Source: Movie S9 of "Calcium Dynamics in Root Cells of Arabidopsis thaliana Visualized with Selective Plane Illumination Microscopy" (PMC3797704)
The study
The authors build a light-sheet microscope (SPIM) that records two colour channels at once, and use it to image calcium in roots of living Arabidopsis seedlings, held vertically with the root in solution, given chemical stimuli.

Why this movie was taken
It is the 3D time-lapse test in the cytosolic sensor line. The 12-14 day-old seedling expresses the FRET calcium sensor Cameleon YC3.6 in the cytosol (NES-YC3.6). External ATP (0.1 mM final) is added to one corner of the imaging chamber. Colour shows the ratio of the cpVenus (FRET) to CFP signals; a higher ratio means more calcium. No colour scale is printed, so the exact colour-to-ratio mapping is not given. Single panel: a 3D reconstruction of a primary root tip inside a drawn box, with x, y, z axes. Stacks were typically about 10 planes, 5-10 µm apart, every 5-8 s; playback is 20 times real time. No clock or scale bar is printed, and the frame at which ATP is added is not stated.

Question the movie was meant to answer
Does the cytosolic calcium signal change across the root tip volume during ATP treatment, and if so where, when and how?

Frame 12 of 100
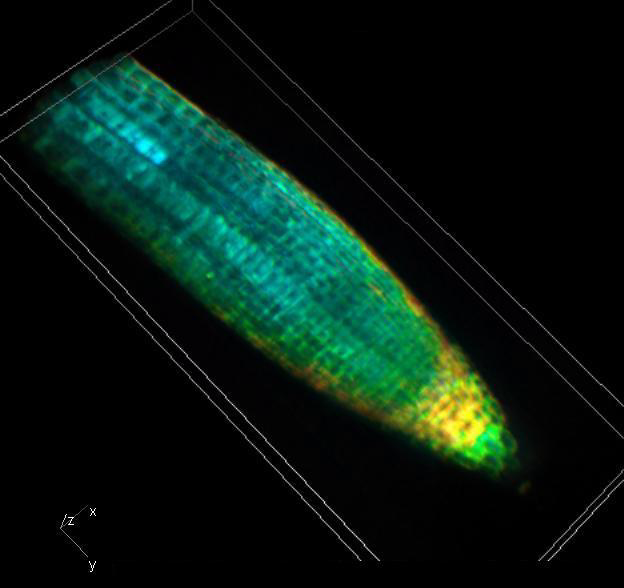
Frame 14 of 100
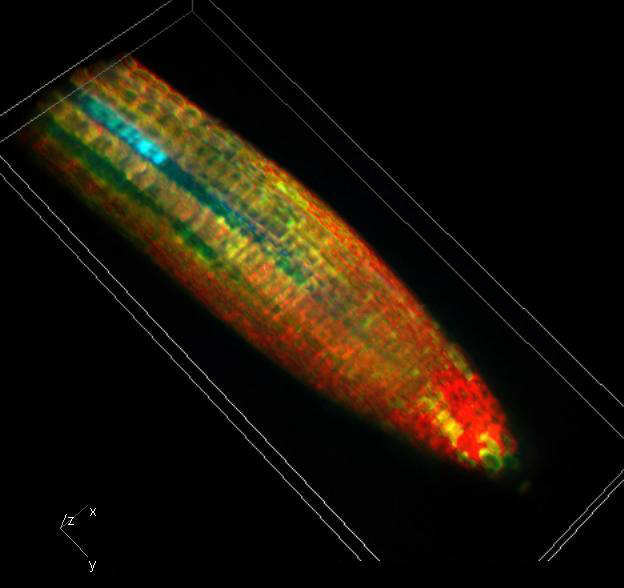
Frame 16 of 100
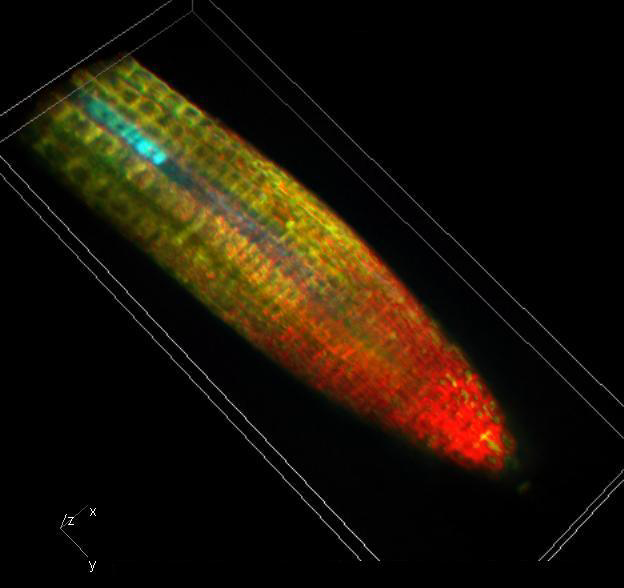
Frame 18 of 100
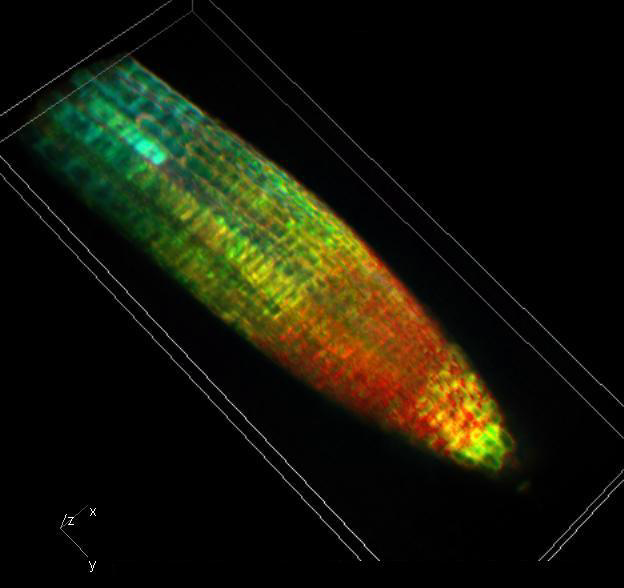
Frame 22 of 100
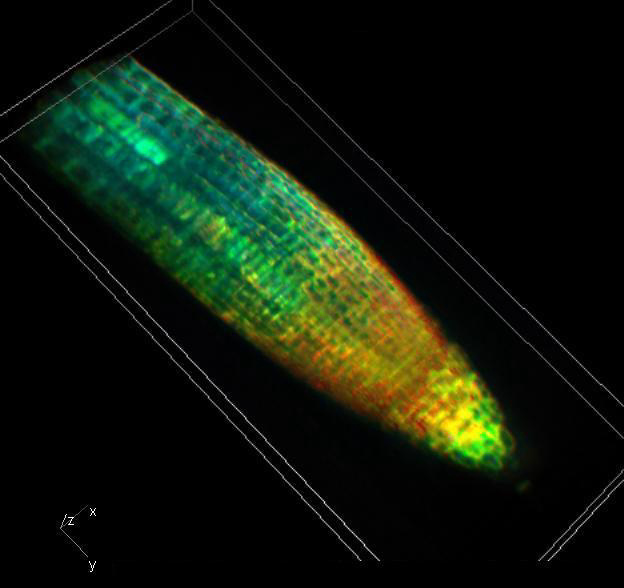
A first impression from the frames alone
The tip repeats a similar response three times, weaker the last time, as if the organ were a damped oscillator. Seen: onsets come at frame 12, at about 46-48, and as a brief cap rise at about 91-94 after a slow flank build-up. The intervals are about 17 and 22 stacks, so roughly 1.5-3 min at 5-8 s per stack. The second response covers less of the older tissue than the first, and the third less still. Inference: partly coupled cells could share a recovery clock, set by store refilling or by release from receptor desensitisation. Bath mixing that brings ATP back could also synchronise them. Three events from one root do not establish a period.

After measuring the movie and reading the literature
Root tip calcium rises again, weaker each time
In one root given one dose of ATP, calcium rose strongly at the tip, then rose again more weakly and a third time faintly over less tissue; the authors plot the first two rises and call them oscillations, and the cause of the repeats is untested.

The repeats are real, but their cause cannot be tested from these files: there is no tracer for ATP, no perfusion, and only one root of this kind.

In that root, cytosolic calcium rises strongly after ATP, recovers, rises again and, late in the movie, rises faintly once more. Meristem peaks are 1.03, 0.70 and 0.25 colour-index units above baseline at frames 16, 52 and 94, against a baseline scatter of 0.004. Amplitude falls in 4 of 4 regions. In older tissue the responding area drops from 98% to 55% to 4%. Across 885 small patches, 863, 739 and 248 local peaks belong to the three events, so the third is a minority response. Drift, bleaching and repeated frames do not explain this.

The first reader missed a hump in the older half of the tip at frame 31, with 427 local peaks, more than the third event. Counting it, peaks are 7, 11 and 21 stacks apart; omitting it, 18 and 21. Three events and uneven spacing do not establish a damped oscillator or a shared clock.

Spatial order gives mixed evidence. The second event starts in the cap, moves up both flanks and reaches the axis last, and its timing map resembles the first (rho 0.71). The third does not follow this cleanly: one flank leads the cap, and its timing matches the others weakly (0.33 and 0.30). Distal amplitude maps agree poorly throughout, 0.13 to 0.36. Tissue responding repeatedly with falling sensitivity would fit. So would a second arrival of ATP, since the dose went into one corner of the chamber, and the flank bias leans slightly that way. I favour cell-generated repeats at about 0.6 over mixing at 0.28. Mock injections were flat in the paper's hands.

No other movie repeats it: 0 of 1 testable. The nuclear 3D movie, from another line, rises once and declines with small shoulders, in line with the authors' remark that nuclei show less resolved peaks. The single-plane movies are too short.

The source paper already holds most of the finding. It reports 'several oscillations', and Figure 6, apparently the same root, plots the main peak, the hump and the second peak within 300 s. By that clock the third rise falls near 410 s, outside the plot. Biphasic or oscillating ATP responses are known elsewhere, and Tanaka 2010, which I could not open, may cover more. What is left is a faint third rise and a shrinking response in one root.

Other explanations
1. Bath mixing brings ATP back: about 0.28. For: 120 µL was put in one corner of a 12 mL chamber, no mixing stated; outside-in order; one flank leads event 3 by about 0.7-1.2 stacks in the distal meristem. Against, weakly: event 2 reaches both flanks together (24.30 and 24.29), but about 9 s per stack cannot resolve diffusion around a 100 µm root. Untested.
2. Handling or injection touch response: about 0.04. n = 3 mock injections gave changes below camera noise, follow-up time not stated.
3. Display, drift, bleaching or frame repeats: under 0.03. Flat baseline, no measured drift, region-specific rises, exact duplicates only. Compression near the red end would understate event 1, not create later events.
4. Fixed-period damped oscillator: about 0.07, as above.

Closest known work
Nearest, opened: PMC3797704 (the source). Same root as far as can be judged; plots main peak, hump and second peak and names oscillations. Left over: a faint third rise past 300 s and the measured shrinking of extent, in 1 root.
PMC10286661 (opened, passages): root ATP signature is biphasic, apical then sub-apical. Same: more than one rise after one dose, apex first. Differs: its second rise is sub-apical, nearer to the frame 31 hump than to event 2.
PMC6943698 (opened, passages): biphasic root response, DORN1-dependent in its 0.1 mM ATP test; says non-synchronised single-cell oscillations underlie averaged signals, citing Tanaka 2010 and Krebs 2012. Differs: here the repeats are visible in organ averages.
PMC7503278 (opened, passages): one tissue-specific reporter line stays raised and oscillates through a 10 min ATP recording after pre-adaptation. Differs: no tip-confined decline in the passages read.
PMC5835324: opened, no relevant passage returned.
Tanaka 2010 (PMC2949047): could not be opened; an untested lead from its title that may well cover the remainder.

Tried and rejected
Regional kymograph, area fractions, drift, brightness and saturation checks, half-rise maps, side comparison, local peak counts; same index on S8 and intensity traces of S5-S7. Local peaks: only 111 of 2,388 fall outside the three events and the hump, so locally independent oscillation is not evident at this smoothing. Distal interpeak intervals cluster near 16-19 and 21-22 stacks with a scatter of short ones, giving no single period. First half-rise map (rho 0.21, 0.24, 0.10) was replaced by a check because its windows began after event 1 had started and accepted stray early crossings; the rise to 0.71 therefore depends on that correction. Side bias as a test of bath mixing is inconclusive at this sampling. No tracer, perfusion, mutant or replicate test is possible from these files.

